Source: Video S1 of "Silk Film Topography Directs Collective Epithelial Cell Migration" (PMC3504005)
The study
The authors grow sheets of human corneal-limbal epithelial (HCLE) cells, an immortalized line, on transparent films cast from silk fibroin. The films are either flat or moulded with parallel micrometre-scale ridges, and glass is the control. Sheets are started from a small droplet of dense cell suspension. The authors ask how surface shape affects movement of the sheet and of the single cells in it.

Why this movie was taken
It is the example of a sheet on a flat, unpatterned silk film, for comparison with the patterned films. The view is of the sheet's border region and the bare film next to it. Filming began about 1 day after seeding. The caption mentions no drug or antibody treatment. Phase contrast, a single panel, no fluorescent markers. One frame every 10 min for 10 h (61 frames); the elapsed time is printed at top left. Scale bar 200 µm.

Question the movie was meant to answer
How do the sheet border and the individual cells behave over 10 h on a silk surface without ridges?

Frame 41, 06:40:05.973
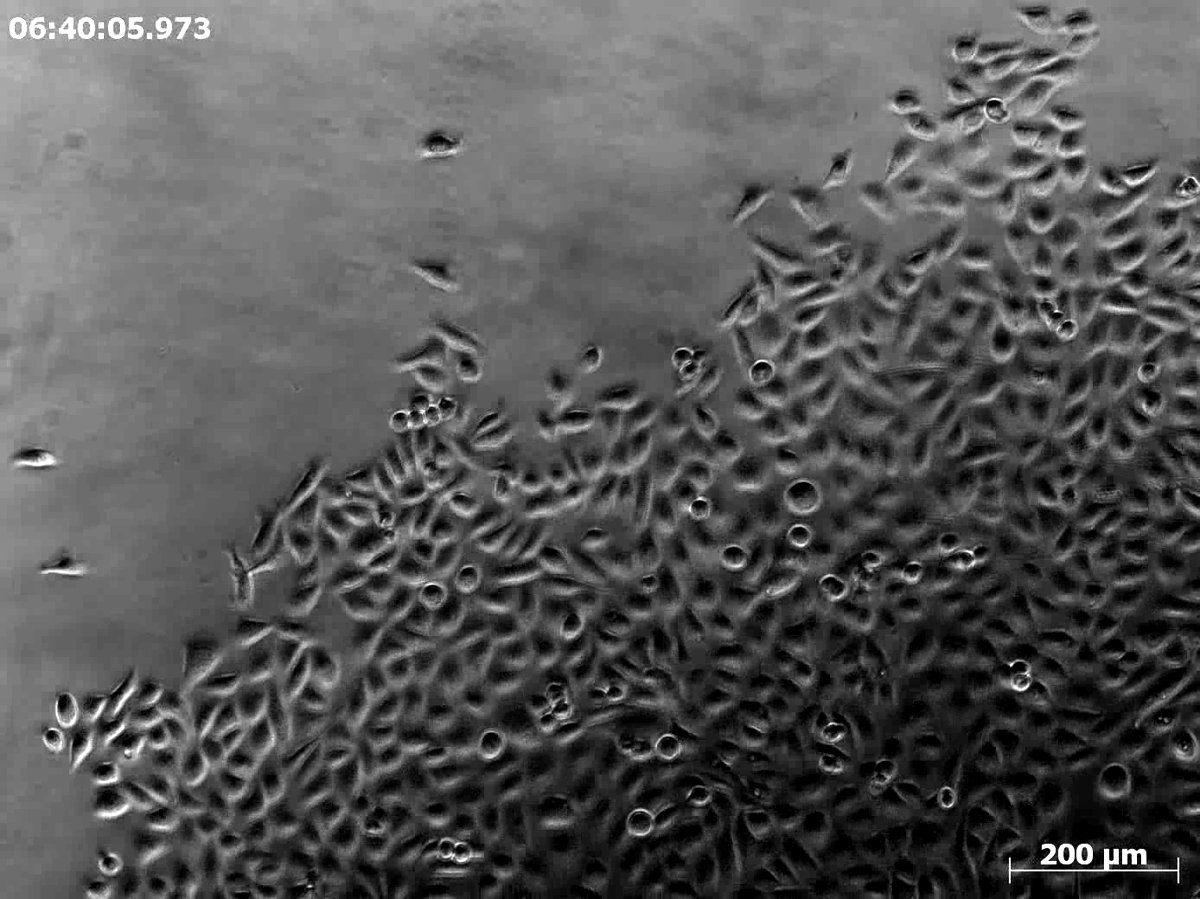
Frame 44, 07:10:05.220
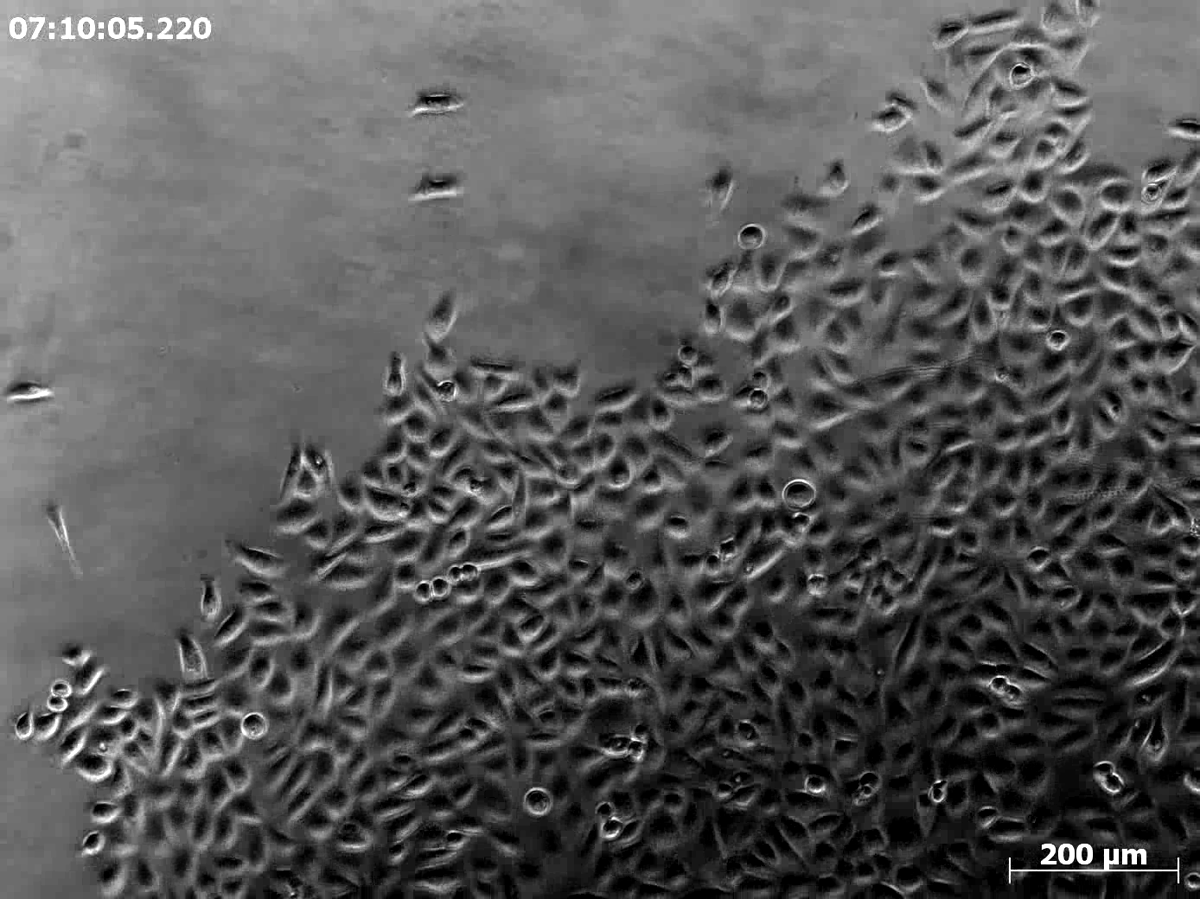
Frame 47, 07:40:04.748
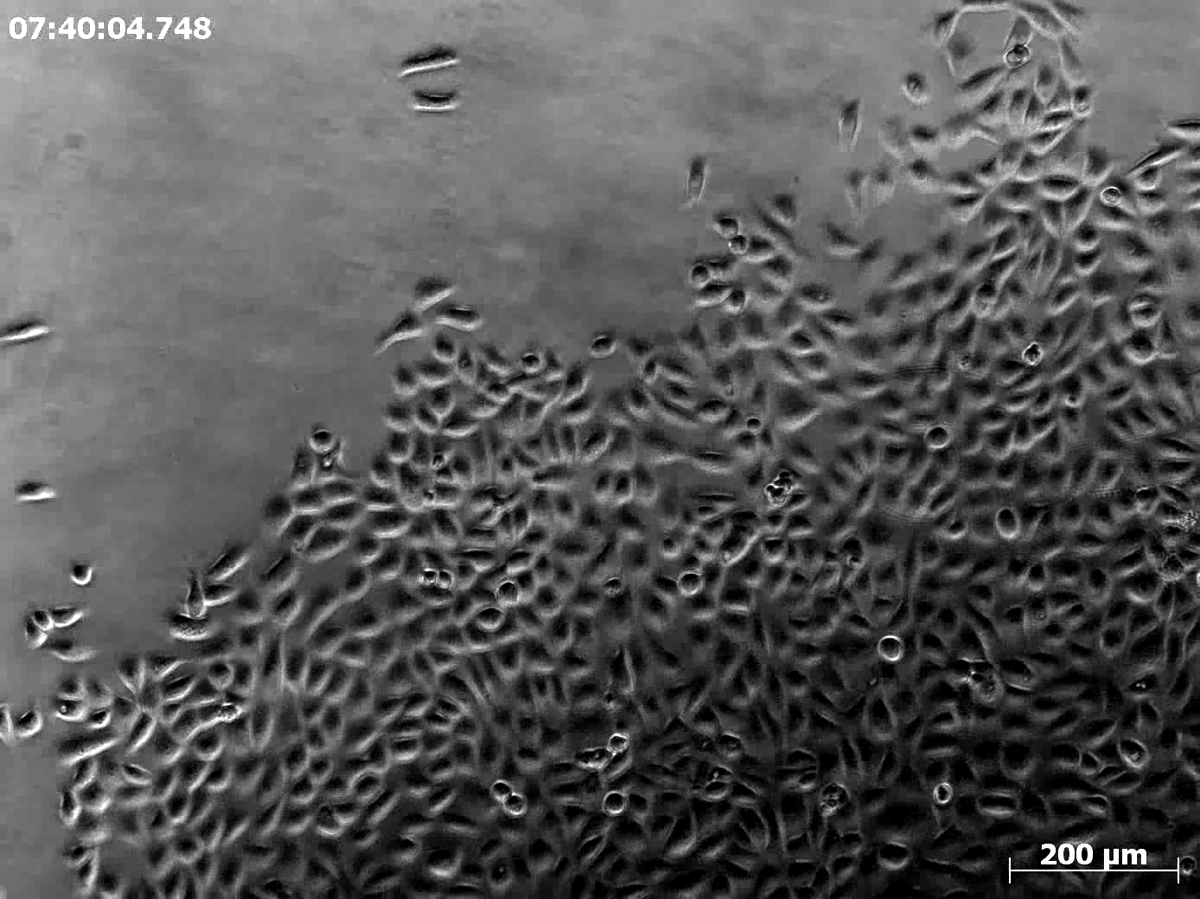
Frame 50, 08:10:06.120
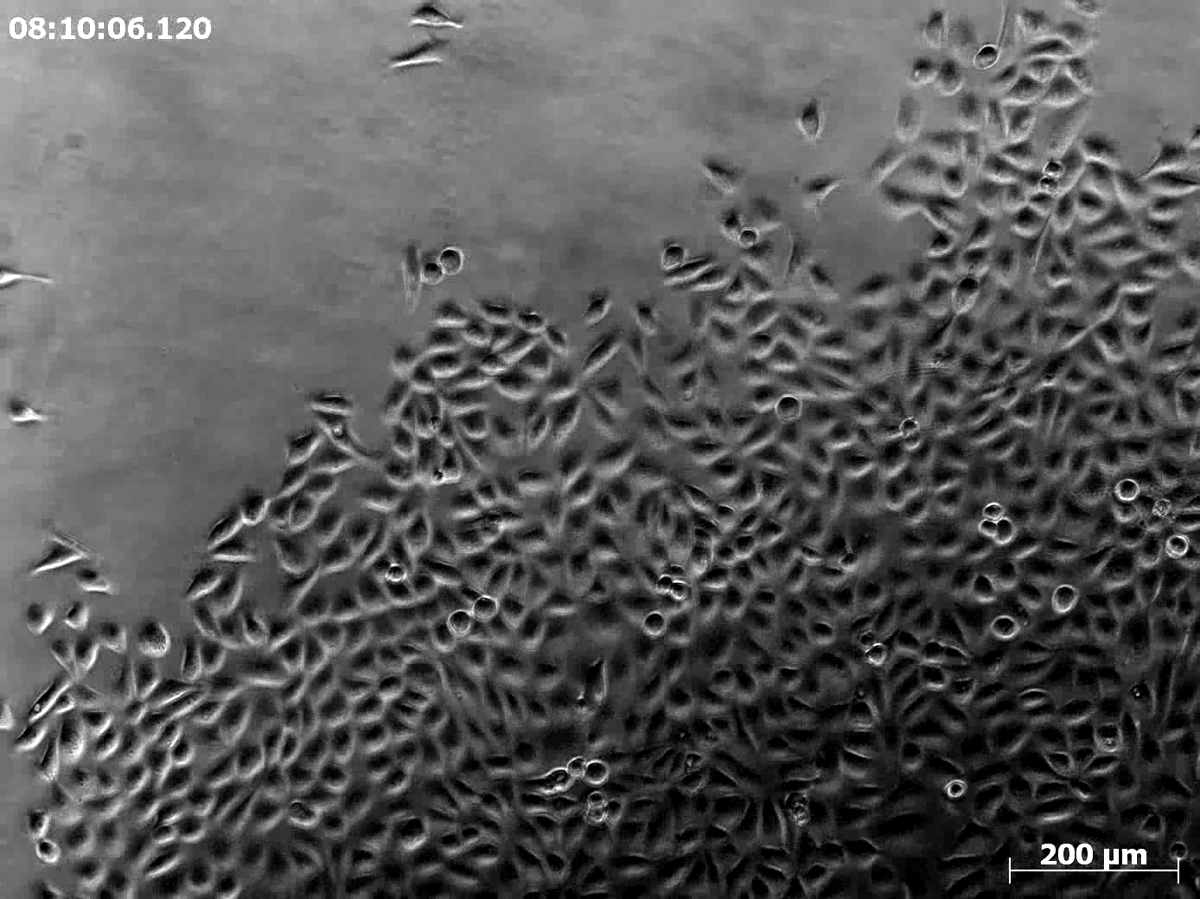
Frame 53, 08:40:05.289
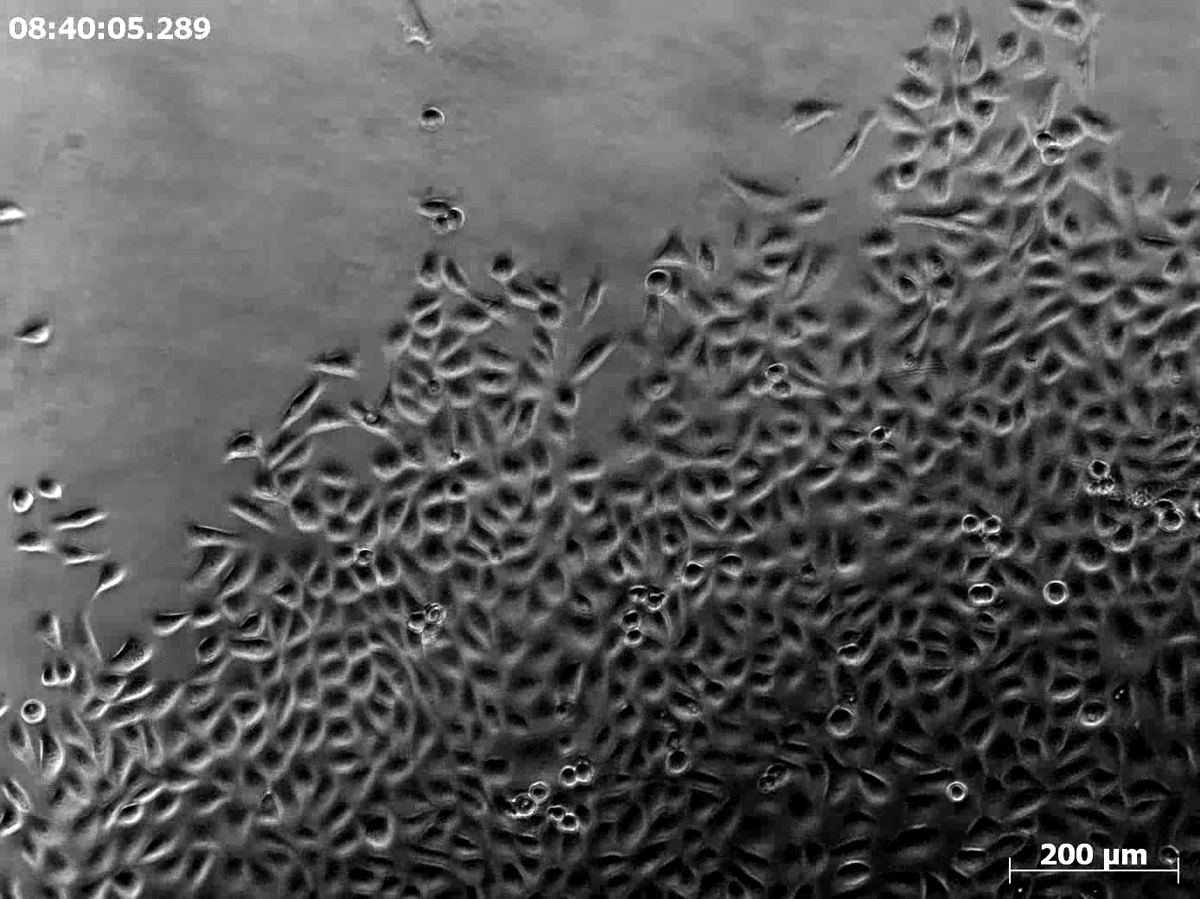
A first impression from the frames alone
The second escapee retraces the first one's narrow path faster than the leader, and the later chain grows on the same line. Seen: the first escapee runs nearly straight outward from the middle lobe. After 06:30 a second cell leaves the same tip and stays almost on the leader's line. It covers about 100 µm while the leader covers 50 µm in each of two 30-minute intervals. The detached tip, the returning cell's daughters and the 09:20-09:40 chain later lie along the same corridor, although open film is free on both sides. Known: keratinocytes can deposit laminin-332 and leave membrane tracks, and fibroin from silkworm lacks RGD. Inference: the leader may condition a weakly adhesive film so that followers are guided and sped up. Such self-made tracks could explain reversible detachment and why the lobe tip keeps extending there. Alternatives are attraction to the leader, a shared exit direction from one tip, or an invisible film feature.

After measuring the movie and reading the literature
Second cell reuses the first escapee's lane
In one of two lanes on a flat silk film, a second corneal epithelial cell follows an earlier escapee's path to within about 5 µm at almost twice its speed, but cells on used film are not generally faster, chance overlap is not excluded, and faint texture already marked the lane before any cell entered it.

Tests that count against the trail reading come first. If used film sped cells up, steps onto used film should be longer. They are not, as a rule: 17.3 against 14.9 px in the main lane, with large scatter, and 20.5 against 21.9 px at the left edge. Only slow cells elsewhere show longer steps on used film, 14.6 against 7.1, seven steps each. If followers were steered, they should overlap more than straight-moving cells from the same tip. A follower with a heading drawn from this movie's runs on unused film lands within the observed offset 19% of the time. Matrix staining, leader removal and flat-film replicates are not available.

What is seen is nevertheless real. In the main lane the follower's centre stays within 4.4 px (5 µm) of the leader's path at 5 of 5 points, although each cell is about 45 px wide, and it moves 28.8 px per 10 min against 15.0. The 100 and 50 µm figures are correct. Until frame 56 the visited film is a strip little wider than one cell; a chain then grows along it and spreads to the right. Drift is negligible.

One detail needs correcting. The follower is probably the leader's former partner, which fell back to the tip and set out again, so part of the route was film it had already crossed.

The second lane, at the left edge, agrees only in part. A cell wanders 33 px off, returns to its leader's path and then moves 26 px per step against about 22. But it had also made 22 and 26 px steps while leaving that path, and another cell moved 18-29 px well off it. So close overlap and near-doubled speed are each seen in one of two lanes.

The lane was also not featureless. Before any cell entered, a faint texture band ran along it: 1.82 under the path against at most 1.48 elsewhere, present in frame 1 but lost at coarse scales. It peaks 10 px to the side, the leader leaves it near the top, and I looked for it afterwards, so it is a rival, not an answer. The paper's smooth-film image covers only micrometres.

Footprint guidance is known in MDCK and breast tumour cells. The source paper plots tracks and speeds but not path sharing. What remains is one clear instance of lane reuse, cause untested, most simply a fast cell moving straight behind a slow one.

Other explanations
1. Self-made trail (laminin, fibronectin, membrane): about 20% as a contributor. The direct test, staining or removing matrix, cannot be done on this movie. The speed test came out against it as a rule: steps onto unused against used film are 14.9 (n=9) against 17.3 px (n=10, sd 11.7) in the main lane and 21.9 (n=17) against 20.5 (n=18) at the left edge; only elsewhere are used steps longer, 7.1 against 14.6 (n=7 each), in slow, mixed cells. Steps are not independent cells. For: ratio 1.9 on the same film in the main lane; the left follower, after wandering 33 px off, returns to its leader's path and then makes 22-30 px steps (mean 26.3) against about 22 for the leader on the same rows. Against: that same cell made 22 and 26 px steps while 15-24 px off the path and leaving it; it strays up to 14 px afterwards (partly image-edge clipping); another cell made 18-29 px while 18-79 px off; a further cell near the path made only 19-22. Its slow phase was also a polarity change. No new film signal behind the main leader: texture ratio mostly 0.8-1.1; lower texture correlation in the lane (0.5-0.7) is expected from re-encoding, so this neither supports nor excludes a trail.
2. Attraction to the leader: about 10%. The gap closes until contact, but the follower then turns back and later cells use the lane without a leader just ahead.
3. The cell retraces its own earlier path: possible only below about y 260.
4. Drift or tracking artefact: excluded.

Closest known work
Nearest, opened: PMC8257581. MDCK cells leave lasting footprints with fibronectin and laminin; on conditioned substrate speed and persistence rise. Same: epithelial cells, faster on used ground. Differs: fibronectin-printed substrates, conditioned by dense cells, direct tests.
Opened: PMC9091308. MCF10CA tumour cells follow hyaluronan and vesicle trails; removing hyaluronan weakens it. Differs: tumour line, intervention, no silk.
Opened: PMC6761181. HCLE migration after mitomycin; its abstract says treated HCLE deposit laminin 332. The passages I read do not describe followers on trails.
Abstract only: PMC8657402, laminin-332-rich keratinocyte migration trails; PMC3341393, deposited laminin-332 gives tight adhesion and suppresses migration, against an automatic speed gain; PMC4030899, limbal cell attachment to Bombyx mori fibroin is unclear.
Left as new: only the single described instance of lane reuse at an HCLE sheet border on silk, cause unknown.

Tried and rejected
Drift: at most about 2 px. Visible residue behind the leader: none measurable, uninformative because of compression. Faster on used film as a rule: rejected in this movie, main 17.3 against 14.9 px and left 20.5 against 21.9 px. Overlap beyond a shared heading: not significant, 19%. Texture along the left lane: slightly raised (1.21 against about 1.0 nearby), but the image edge interferes. Patterned movies as controls: no second passage seen. Not possible here: staining, leader removal, laminin-saturated film, flat-film replicates.

